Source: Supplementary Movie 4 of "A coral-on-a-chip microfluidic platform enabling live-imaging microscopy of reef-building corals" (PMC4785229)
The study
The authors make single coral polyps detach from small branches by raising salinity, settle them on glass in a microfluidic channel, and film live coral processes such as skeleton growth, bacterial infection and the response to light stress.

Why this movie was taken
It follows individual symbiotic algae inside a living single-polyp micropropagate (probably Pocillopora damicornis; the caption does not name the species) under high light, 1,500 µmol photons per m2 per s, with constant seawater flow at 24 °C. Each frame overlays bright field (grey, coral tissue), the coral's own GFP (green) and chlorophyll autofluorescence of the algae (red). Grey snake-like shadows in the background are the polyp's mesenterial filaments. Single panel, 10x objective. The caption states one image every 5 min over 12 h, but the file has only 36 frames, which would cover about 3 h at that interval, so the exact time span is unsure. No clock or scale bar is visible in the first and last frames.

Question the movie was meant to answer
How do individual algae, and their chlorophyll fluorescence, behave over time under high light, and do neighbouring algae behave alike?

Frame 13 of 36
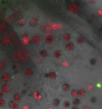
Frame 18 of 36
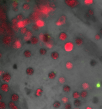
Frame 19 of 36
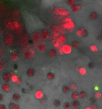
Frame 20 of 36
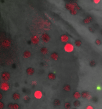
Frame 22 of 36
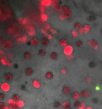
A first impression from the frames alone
Three close neighbours take three different courses: one jumps, one roughly doubles, one appears to fade. Frames show three patchy algae with broadly similar chlorophyll at frames 12 to 14. One becomes a saturating disc at frames 16 to 17. Its touching partner brightens and stays brighter. The third looks duller from about frame 18, stays dim while its neighbours are sharp, and is a small, faint remnant at frame 36. The earlier notes follow only the first two cells. Known: fluorescence can rise when photochemistry or quenching fails, and fall when quenching deepens or pigment is lost. Inference: algae in one patch of tissue under nearly the same light can take opposite routes, so host-cell state, algal strain or cell age may matter more than light dose.

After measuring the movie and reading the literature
Neighbouring algae diverge, but third hardly fades
Under strong light one coral alga flares at least four-fold and vanishes and its touching neighbour more than doubles, as the paper broadly reports, while a third alga said to fade only brightens a little and then returns to about its early level, partly in step with tissue movement.

The claim that T truly fades needs a z-stack and raw fluorescence, and its cause needs Fv/Fm and genotypes; none exists here. The file is a small 8-bit overlay, so values are relative.

Three algae lie within about two cell diameters in coral tissue under high light. The first reader proposed a flare, a doubling and a fade. I followed all three and six control algae through 36 frames using red minus green with local background removed.

Two of three routes hold. The disc-former rises at frame 16, clips from 17, reaches at least 4.3-fold and is gone by 31. Its touching partner rises about 2.6-fold and stays 2.3-fold up after the disc has gone, so this is not spilled light.

The third is mostly not as described. It was already dimmer at frames 12 to 14. It did not dull at 18; it brightened by about a third, marginally significant, then fell at 31 to 36 to three quarters of its level in frames 1 to 15. That equals frames 2 to 8 (p=0.37). Its bright-field body keeps its size; only the red patch shrinks. Contrast with brighter neighbours may explain the impression.

Its signal is lower when it is stretched away from reference cells (rho=-0.65). Frame-to-frame changes agree (rho=-0.50), and only 1 of 35 time shifts does as well. Against this, the link is not significant within frames 16 to 30 or 31 to 36 alone, controls show no consistent link, and about a quarter of the signal stays missing late after correction. Control normalisation also leaves the dip. A modest real decline is therefore possible.

Elsewhere in this movie, two more algae became discs. In 3 of 3 disc-formers followed, a near neighbour did not become a disc; the two further neighbours stayed flat where tracked. Loss was seen for 1 of 3 discs, a doubling neighbour for 1 of 3, and a clear fade for none. Movie 3 gave 0 to 2 opposite pairs of 9 to 22 per window, no more divergence than chance.

That near neighbours differ is the paper's own statement: Figure 4d,f marks and plots the first two cells, and the Discussion cites localization, innate variability and host signalling. The third alga is visible but unplotted. Cell-to-cell variation is also known in cultured symbionts, and weakly fluorescent degraded ones are known among expelled cells. Host state, strain, age and equality of light are untested. 'Opposite routes' is too strong: strong, moderate, and little or no response fits what was measured.

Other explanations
1. Real late pigment loss or quenching in T, about 25%: for, the residual deficit, the control-normalised test, and steady bright-field contrast (0.32 to 0.30); against, frames 2-8 equally low, six autocorrelated late frames, post-hoc boundary, and control c4 at 0.80 in one setting.
2. Disc spill raised T until X vanished, about 5%: the timing fits, but red-green excess is zero by 6 px along the open directions measured, and T is 10-13 px away. The direction towards T itself was not measured.
3. Plain defocus: not favoured, as body size is constant and relative granularity is 1.48, 1.22, 1.30, 1.15, 1.51 by window, but tilt or rotation remains possible.
4. A second alga moved over X: not excluded at this resolution; the paper treats X as one cell.
5. Strain, age or host-cell state as cause: untested.

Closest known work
Nearest: PMC4785229 (source, opened): same movie, the same two diverging cells and the same conclusion. Left as new: only T's course, and two further disc-formers beside non-disc neighbours, which are more cases of the paper's claim.
PMC9296599 (opened, passages): single-cell Fv/Fm of cultured Symbiodiniaceae under heat, heterogeneity rising 40-180-fold; differs in culture, heat and measure.
PMC4262390 (opened, passages): corals expel normal and degraded (about half-size, weakly fluorescent) Symbiodinium; cells counted, not followed in tissue. T keeps its body size, so does not match the degraded form.
PMC6592900 (opened, passages): live imaging of Aiptasia larvae with an algal expulsion event; no neighbour comparison in the passages read.
PMC4768073 (search abstract only): symbiont acclimation depends on vertical tissue position.

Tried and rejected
Automatic tracking of P and X jumped onto the disc; hand positions used. Four aperture/background settings gave the same T pattern. Disc halo tested and not supported. Control normalisation did not remove the late dip. Position explains much, not all, of T's course. A first Movie 3 test suggested neighbours were more alike than random (0.22 against 0.66), but included pairs close enough to share blur; with pairs 7-22 px apart this held only in the first window and the result is not consistent. Positive control: the method finds the X flare and P rise, and a formerly dark body rising from about 1 to 9 units; that body was not pursued.

